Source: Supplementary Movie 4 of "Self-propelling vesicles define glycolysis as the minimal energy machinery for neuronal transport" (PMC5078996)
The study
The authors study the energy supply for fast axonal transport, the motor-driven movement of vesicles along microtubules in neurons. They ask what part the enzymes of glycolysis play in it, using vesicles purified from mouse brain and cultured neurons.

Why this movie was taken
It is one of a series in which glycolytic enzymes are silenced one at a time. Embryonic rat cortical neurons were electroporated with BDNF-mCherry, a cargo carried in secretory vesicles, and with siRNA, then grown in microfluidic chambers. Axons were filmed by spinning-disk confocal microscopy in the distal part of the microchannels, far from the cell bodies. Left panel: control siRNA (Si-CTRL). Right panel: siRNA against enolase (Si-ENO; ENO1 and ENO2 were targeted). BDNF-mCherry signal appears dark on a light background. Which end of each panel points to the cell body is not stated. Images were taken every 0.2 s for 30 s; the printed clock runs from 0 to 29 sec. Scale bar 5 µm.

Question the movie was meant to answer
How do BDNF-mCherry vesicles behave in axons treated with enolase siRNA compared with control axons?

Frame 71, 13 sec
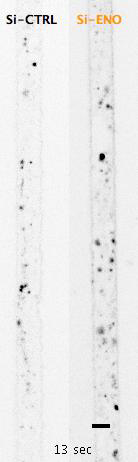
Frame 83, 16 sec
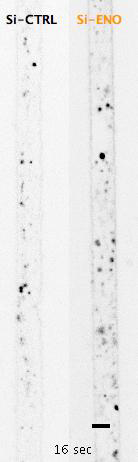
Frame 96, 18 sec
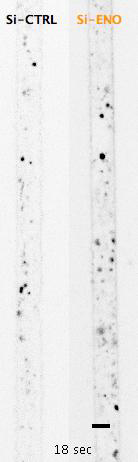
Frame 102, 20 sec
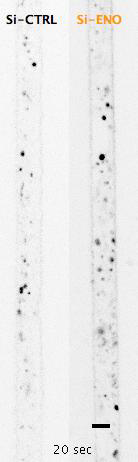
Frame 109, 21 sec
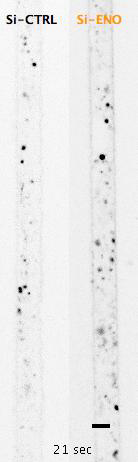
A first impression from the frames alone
A long-parked control punctum departs after another vesicle merges with it optically. Seen: the bright punctum holds its place for most of the first 18 s. A slower vesicle reaches it, passes, turns back and becomes unresolvable from it by about frame 96. The combined bright spot then leaves, gradually accelerating, and keeps moving for several seconds. No comparably bright spot stays at the old position, and the two are not seen to separate again before another carrier catches up. Inference: the incoming vesicle may have docked with or fused to the parked one, bringing engaged motors or motor-activating adaptors. If vesicles carry their own glycolytic supply, it may also have brought fuel. Coincident restart, or a hidden parked vesicle on a neighbouring track, is also possible.

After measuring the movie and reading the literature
Parked vesicle leaves with a returning vesicle
In one control nerve fibre, a cargo vesicle parked for about 18 seconds left together with a second vesicle that had come back to it, but it began to move slightly before the two met, and parked vesicles elsewhere did not clearly restart more often after contact.

The idea under test is that a parked BDNF vesicle left because another vesicle joined it. The tests that would show cause or fusion, namely two-colour labelling and content mixing, cannot be done on this movie. The test that could be done, restart rate near contacts, gave no significant excess.

What is seen is one event in one control axon. The parked vesicle creeps half a micrometre in 18 s. A dimmer visitor overlaps it around frames 75-79, reappears above it, turns and comes back. By frame 94 they form one spot, which waits 0.8 s, runs at about 1.5 µm/s, slows to 0.85 µm/s and stops at frame 134 after about 7 µm. Fitted light from the departing spot (3000-3400) is at least the sum of the two parents (2000 and 790), and the old site is empty afterwards. Thus both left. The small excess cannot be interpreted because the parked vesicle was already brightening, probably by focus.

Several measurements speak against contact as the cause. The parked vesicle begins to move at frame 92 with the visitor still about 1 µm away. It had three contacts and restarted at one. In control panels of six movies, 21 of 31 departures lay near a contact against 18.8 expected, p = 0.19; counting doubled sites once, 17 of 27. The scan recovers this event but is permissive, so a weak effect remains possible. None of the five other control panels showed a clear merge with joint departure. In one, two parked vesicles left within about a second of a contact but parted from the passer in opposite directions. A neighbouring punctum here also restarted at frames 97-98 with no merger.

In favour of some attachment, the two stay unresolved for 8 s and stop together, and the parked vesicle moved towards the visitor, so it was not simply shoved. A forced two-spot fit mostly puts the visitor ahead, but its order flips once and the joint spot is no wider than a single vesicle. Fusion is not distinguishable from overlap, and nothing measures fuel.

The paper reports mean velocities, leaves static vesicles out and, in the parts read, does not discuss contacts. The nearest work opened, on crowding, describes stationary cargo impeding moving cargo. Joint departure of two same-type vesicles is all that is left as new.

Verdict: joint departure confirmed; chance restart the best account; causation, fusion and fuel transfer not supported.

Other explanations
1. Contact or tethering by V caused the restart, about 20%. For: timing; V had just run upward at about 1.4 µm/s; P moved towards V, so it was not pushed. Against: P starts before optical contact; 2 of 3 contacts without effect; no significant excess in controls.
2. Attachment during the run, whatever started it, about 40%. For: 40 frames together and a joint stop; a constrained two-spot fit mostly places V 0.3-0.6 µm ahead. Against: that fit forces two spots, its order flips at frame 107, and its fixed flux had to be scaled up to 1.3 times; a single Gaussian has width 1.2-1.4 px, the same as P alone, so no clear elongation.
3. Membrane fusion, about 5%. Additive light cannot tell it from overlap; no content-mixing marker. Cannot be run on this movie.
4. Fuel delivery, under 3%. No ATP readout; control axon. Cannot be run on this movie.
5. Only one vesicle left, or one remained: excluded at this sensitivity.
6. Drift or repeated frames: excluded. Focus change is present and makes the flux excess uninterpretable, but does not explain the emptied site.

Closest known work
Nearest opened: PMC6823667, crowding review. Same: moving and stationary cargo meet in axons. Differs: passages read describe impeded movement and build-up, not joint departure. 
PMC9718525 (opened): NPY organelles in vivo overtake, pass, reverse and pause. Same single-vesicle behaviours; passages read have no pairing with restart.
PMC2838897 (opened): peptide granule pausing and plasma-membrane fusion in axons; no granule-granule restart in passages read.
PMC6890474 (abstract only): RNA granules hitchhike on lysosomes; different organelles.
Che 2016, PMC4695265: cargos slow at stationary organelles; not in the open collection, content unchecked.
Left as new: one example of two BDNF vesicles leaving a parking site as an unresolved pair.

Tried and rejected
First track-based scan: lost P at the merge and did not list the known event, so it failed its positive control; its result (2 of 26 restarts, 7.7%, near a contact against 6.2% by chance) was also no excess. Site-based scan recovered P at frame 92; its contact definition is loose (55% of site-frames lie near one) and 4 sites are listed twice, so it can exclude only a strong effect. Movie 5 control (other3), frame 62: noisy, parked spot moved late. Unmasked intensity rejected because up to 4 pixels clip. si-RNA and drug panels not scored; no two-colour or photoactivation data exist.

